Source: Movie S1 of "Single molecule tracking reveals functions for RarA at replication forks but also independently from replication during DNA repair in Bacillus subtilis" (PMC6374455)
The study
The authors use epifluorescence and single-molecule microscopy to study RarA, a conserved ATPase proposed to act in DNA replication and recombination, in live bacteria with and without DNA damage and in various mutants.

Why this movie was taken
It is a time-lapse of exponentially growing cells, with no drug treatment mentioned. RarA-mVenus is expressed from its original gene locus as the only source of RarA. mVenus, a bright YFP variant, reports where RarA accumulates; in epifluorescence, only places where several molecules gather are readily seen as spots. Single panel: bright field (grey, cell outlines) overlaid with mVenus (yellow). The cells grow in short chains. One image every 3 min, 11 frames in the file (about 30 min if none are skipped; the text describes 60 min experiments), played at 4 frames per second. No clock is printed. White scale bar 5 µm.

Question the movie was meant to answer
Where is the RarA signal in growing cells, in which cells is it seen as spots, and what, if anything, happens to these spots over time?

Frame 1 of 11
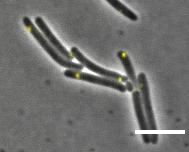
These Bacillus subtilis cells are growing rods that lengthen, copy their single circular chromosome and divide, with sisters often staying joined in chains. In B. subtilis, replication machinery usually works near midcell or the quarter positions, within the nucleoid. RarA belongs to the AAA+ ATPase family, related to clamp loaders; its bacterial relatives bind SSB, the protein coating single-stranded DNA, so it is thought to help at stalled or gapped forks. With RarA-mVenus as the only RarA, a spot marks several molecules gathered together, while dispersed molecules would blend into a dim background. The movie asks whether such assemblies stay put, move or come and go without added damage.

RarA is now gathered in only some cells, usually as one spot per visible rod. The strongest assemblies sit near the pole of the short rod and partway in from a pole in a neighbouring chain; weaker ones lie near other cell ends, and several rods show none. These near-pole sites do not obviously match a midcell replisome, but unresolved septa could make one rod two cells, and neither DNA nor replisome is labelled. The uneven pattern probably reflects intermittent gathering, perhaps at troubled forks, though one frame cannot separate this from stable cell-to-cell differences.

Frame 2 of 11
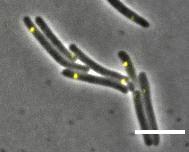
RarA behaves differently from cell to cell over this interval. In the short rod the assembly has left the near-pole site and now lies roughly 1 µm further along the cell. The rod also bent, but the pole itself barely moved, so growth or bending is unlikely to explain the whole shift. A locus fixed on the chromosome would usually move less in 3 min, so the complex probably travelled, or one cluster dispersed and RarA gathered at another site; this sampling cannot tell which.

In the neighbouring chains, the spots stay at about the same distance from their cell ends while the cells shift slightly, as expected if RarA is held at a persistent site, perhaps on DNA. Several look brighter, which could mean recruitment or simply better focus. The cell at the upper edge has advanced by about 1 µm, probably pushed by growth of its chain, and now shows a weak spot set back from its pole.

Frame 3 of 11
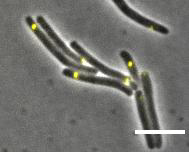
RarA is now mostly staying where it gathered. In the short rod, the assembly that relocated earlier remains about 1.1-1.2 µm from the pole, so that move was not the start of steady travel; RarA may have settled on a new site, perhaps a stretch of DNA being processed. Strong spots in the neighbouring chains also persist, keeping their distance from the cell end to within about 0.3 µm, a shift that slight movement of the chromosome could explain.

The cells keep growing: the overlapping ends of the two long rods advance by nearly 1 µm, and the spot near one of those ends moves with it. The cell at the upper edge slides about 2 µm, with its weak spot still about 1.5 µm from the pole, so RarA is carried with the cell.

Weak gatherings seem less durable: in one of the paired rods, the faint patch set back from the pole is gone and a diffuse signal lies at the pole. This could be turnover, but it is close to the detection limit.

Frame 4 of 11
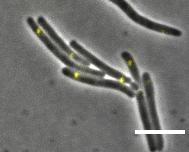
RarA assemblies now behave unevenly again: some hold their site while others shift within the cell. In the second of the two long overlapping rods, RarA was near the growing inner end; that end has pushed forward by roughly 1 µm, yet the spot now lies about 1 µm closer to the opposite pole, and is fainter. This shows the assembly is not fixed to that cell end. A cluster may have relocated, or dispersed while RarA gathered elsewhere. Its neighbour's spot moves about 0.5 µm further from its pole, small enough for chromosome movement to contribute.

By contrast, the assembly in the lower rod and the one in the short rod stay roughly 1.2-1.4 µm from their poles, as if held at persistent sites. The upper cell slides again with its weak spot in step.

Most spots dim together, so bleaching or focus probably contributes, and this is not good evidence that RarA is leaving. The faint patch near the pole of one paired rod is also lost.

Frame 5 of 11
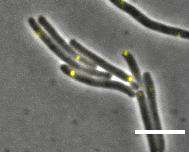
RarA in the short rod has reversed its earlier shift: it now lies almost at the pole, about 1 µm from its last site, although the pole barely moved. Growth or bending cannot account for that, and the return argues against my suggestion of a lasting new site. Either a cluster moves back and forth or RarA disperses and regathers; 3 min sampling cannot separate these.

In the rod beside the two overlapping ones, the strong spot is about 0.7 µm closer to the junction with its neighbour, a move that growth and chromosome motion may partly explain. The lower rod's assembly holds about 1.3 µm from its pole, so persistent and mobile gatherings coexist in undrugged cells. RarA in the outermost rod spreads into a fainter patch, perhaps partly dispersing.

The lower spot's recovery in brightness shows that bleaching alone did not cause the previous dimming. The upper chain slides on, carrying its weak spot and bringing another into view.

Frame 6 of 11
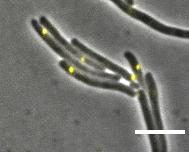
RarA in the short rod has jumped again, from almost at the pole to roughly 1.8 µm inside the cell, while the pole moved only slightly. This is deeper than its earlier inner position, so it is not simply switching between two fixed sites. A compact cluster that roams and sometimes halts would fit: in other work, RarA-mVenus foci move through the whole cell between 3 min images, and most stay present while doing so (PMC6458690). Release at one place and regathering at another remains possible here, because the route is unseen.

In the outermost rod, the diffuse patch has become a compact, bright spot at nearly the same distance from the pole (about 1.5 µm). RarA may have reassembled where it had spread out, perhaps on the same stretch of DNA, though refocusing could give a similar change.

The lower rod's assembly holds about 1.3 µm from its pole, and the one near the chain junction also persists. The overlapping rods keep growing, one inner end advancing by about 0.8 µm, so these changes in RarA accompany continued growth. The upper chain's weak spot slides on with its cell.

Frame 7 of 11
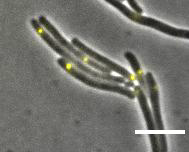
RarA in the short rod now lies deeper still, about 2.3 µm from the pole compared with roughly 1.8 µm before, while the pole stays put. This is the farthest site so far, and the step is smaller than the earlier jumps, so chromosome motion could contribute. The spot's peak is slightly weaker but its total signal is not lower, so there is no sign that RarA is leaving it.

Elsewhere RarA mostly keeps its place. The lower rod's pole slides outward by about 0.3 µm and its assembly moves with it, still about 1 µm from the pole. The gatherings in the overlapping rod and near the chain junction also persist. The outermost rod's re-formed spot stays compact but lies about 0.3 µm nearer its pole, consistent with RarA held on a slightly mobile site such as DNA. A faint RarA patch also remains below the short rod, where the upper end of one paired rod meets the lower rod.

Growth continues alongside: an inner rod end advances about 0.5 µm, and the upper chain slides nearly 1 µm with its weak signal.

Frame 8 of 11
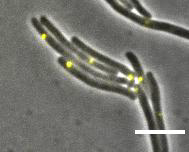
RarA changes place in several cells over this interval. In the short rod the assembly lies deeper again, about 2.9 µm from a nearly still pole compared with 2.3 µm. The rod is only about 3.5 µm long, so RarA is now close to the other end, at the chain junction. Successive inward shifts could mean a cluster drifting with DNA, but its earlier reversal argues against steady transport. About 1 µm beyond it, where the upper end of a paired rod meets the lower rod, the faint RarA patch roughly doubles in brightness, by recruitment or better focus.

In the rod to its side, the weak gathering about 1.5 µm from the pole is gone, and a faint spot has appeared roughly 2.6 µm further along. With one spot before and one after, a single cluster may have travelled; loss at one site and assembly at another fits equally well, and an unseen septum could put them in separate cells.

The outermost rod's spot moves about 0.8 µm inward, reversing its last shift, while the lower rod's assembly still holds about 1.1 µm from its pole. The upper chain slides another micrometre with its weak signal.

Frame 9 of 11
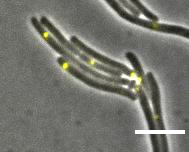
RarA mostly holds its sites over this interval, including in the short rod. Its assembly there stays about 2.8-2.9 µm from the nearly still pole, so the inward drift of the last few intervals has paused near the rod's junction end. Pauses mixed with jumps and a reversal fit a mobile cluster that halts for minutes at a time better than steady directed transport, although the route between sites remains unseen.

The lower rod's assembly, until now the steadiest, shifts about 0.4 µm, mainly across the cell, and ends about 0.9 µm from its pole. The outermost rod's spot moves about 0.3 µm, also mainly across the cell rather than along it. Both shifts are small enough for chromosome motion or slight image misalignment.

The weaker RarA patch at the junction, where the lower rod's inner end meets a paired rod, keeps its brightness, so this gathering too lasts beyond one image, though its owner is unclear. The faint spot in the rod beside the short one also persists. An inner rod end advances about 0.5 µm, and the upper chain slides about 1 µm with its diffuse signal, so growth continues while most assemblies persist.

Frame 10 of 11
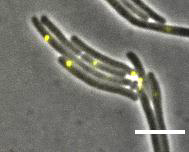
RarA in the rod beside the short one has changed place again: the faint spot about 4.4 µm from the pole is gone, and a diffuse patch now lies about 2 µm from the nearly still pole. A gap of over 2 µm is too large for growth or chromosome drift. Only one gathering is visible each time, so one cluster may have moved back along the rod; dispersal and fresh recruitment would look the same at this sampling. An unseen septum could still put the two sites in separate cells.

The strong assemblies mostly persist. In the short rod RarA stays about 2.8-3.0 µm from the pole for a third frame, and the spot near the chain junction also holds. The short rod's signal now almost merges with the weaker patch beyond its junction end, so the stretched shape is probably two neighbouring gatherings rather than one extended cluster. The lower rod's assembly shifts about 0.4 µm, mainly back across the cell, and stays about 1 µm from its pole. The outermost rod's spot shifts about 0.3 µm inward. DNA movement could explain both small steps.

The upper chain slides about another micrometre, its diffuse signal roughly keeping pace, so growth continues.

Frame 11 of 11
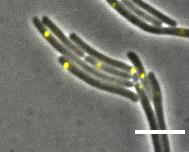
RarA in the short rod keeps its assembly near the junction end, now about 2.6 µm from the outer pole and so about 0.3 µm further back toward it. With that shift, it stands apart again from the weaker patch about 1 µm deeper. That patch was already there in the preceding frames and is now fainter; it lies roughly 3.6 µm from the short rod's outer pole, at or beyond the end of this 3.5 µm rod. It therefore more likely belongs to the paired rod that meets the short rod there, and gives no evidence that one cluster split.

Elsewhere, the outermost rod's assembly moves about 0.5 µm back toward its pole, while the lower rod's shifts mainly across the cell and the junction spot persists. The loose patch beside the short rod has nearly faded, consistent with dispersal or defocus. The upper chain slides over 1 µm, probably carrying another gathering into view rather than forming it.

Across the movie, undrugged cells differ: RarA persists for many minutes in some and relocates or fades in others, while growth continues.

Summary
RarA, an AAA+ ATPase, is thought from other work to act at gapped or stalled replication forks. Here it forms visible assemblies in some growing, undrugged B. subtilis cells but not others. Times assume 3 min per frame. In the lower rod, RarA stays 0.9-1.4 µm from the pole for all 30 min, even as growth pushes that pole outward. Assemblies in the outermost rod and near the chain junction also persist; the outermost one ranges from about 1.1 to 2.5 µm from its pole in steps of up to 0.8 µm, which chromosome movement and elongation could partly explain. In the short rod, about 3.5 µm long, RarA moves inward by 3 min, returns almost to the pole at 12 min, lies about 1.8 µm in at 15 min and 2.6-3.0 µm in, near the other end, from 21 to 30 min. A weaker patch just beyond that end brightens at 21 min and persists. Weak gatherings in the paired rods fade or shift. Meanwhile the rods elongate, the long ones by roughly half, and slide into parallel bundles. RarA probably acts as mobile assemblies that halt at times, perhaps on DNA, but the route is unseen.

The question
Partly answered. RarA is seen as spots in a subset of cells, usually one per visible rod and often 1-2 µm from a pole; other rods show none or a faint, diffuse signal (frames 1, 6, 9). Spots have two kinds of behaviour: persistence near one site (lower rod, frames 1-11) and relocation (short rod, frames 1, 2, 5, 6 and 8). Weak ones shift or fade (frames 7-11). So RarA assemblies are dynamic without added damage, but not uniformly so. The movie alone cannot separate a moving cluster from dispersal and regathering; other work reports foci that move through the whole cell with halts and mostly stay present, which favours movement (PMC6458690). It also cannot place spots on DNA or replisomes, or always assign them to cells, because septa are unresolved and cells touch at the junction.

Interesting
First, several lasting assemblies lie 1-2 µm from a pole. If hidden septa divide the long rods, these could be quarter positions, where replisomes often work; this softens my early doubt about a replisome match, and foci are reported mostly close to forks (PMC7031210). Confidence is low to moderate. Label membranes and DnaX together with RarA.

Second, RarA may be unequally shared between sisters. In the second overlapping rod a probable division gap is visible from about 24 min, with a spot about 1.5 µm beyond it and none clearly seen on the other side. This could reflect different replication states or unequal inheritance. Confidence is low, from one case. Track RarA through many divisions with membrane dye and z-stacks.

Third, one assembly may sweep a long stretch of cell. In the rod beside the short one, a single weak spot lies about 1.5, 4.1, 4.4 and 2.1 µm from the pole in frames 7-10, never two at once, as expected of one travelling cluster. Confidence is low, as the signal is weak and an unseen septum could separate the sites. Image every few seconds with membrane dye, and photobleach one spot to test for exchange.

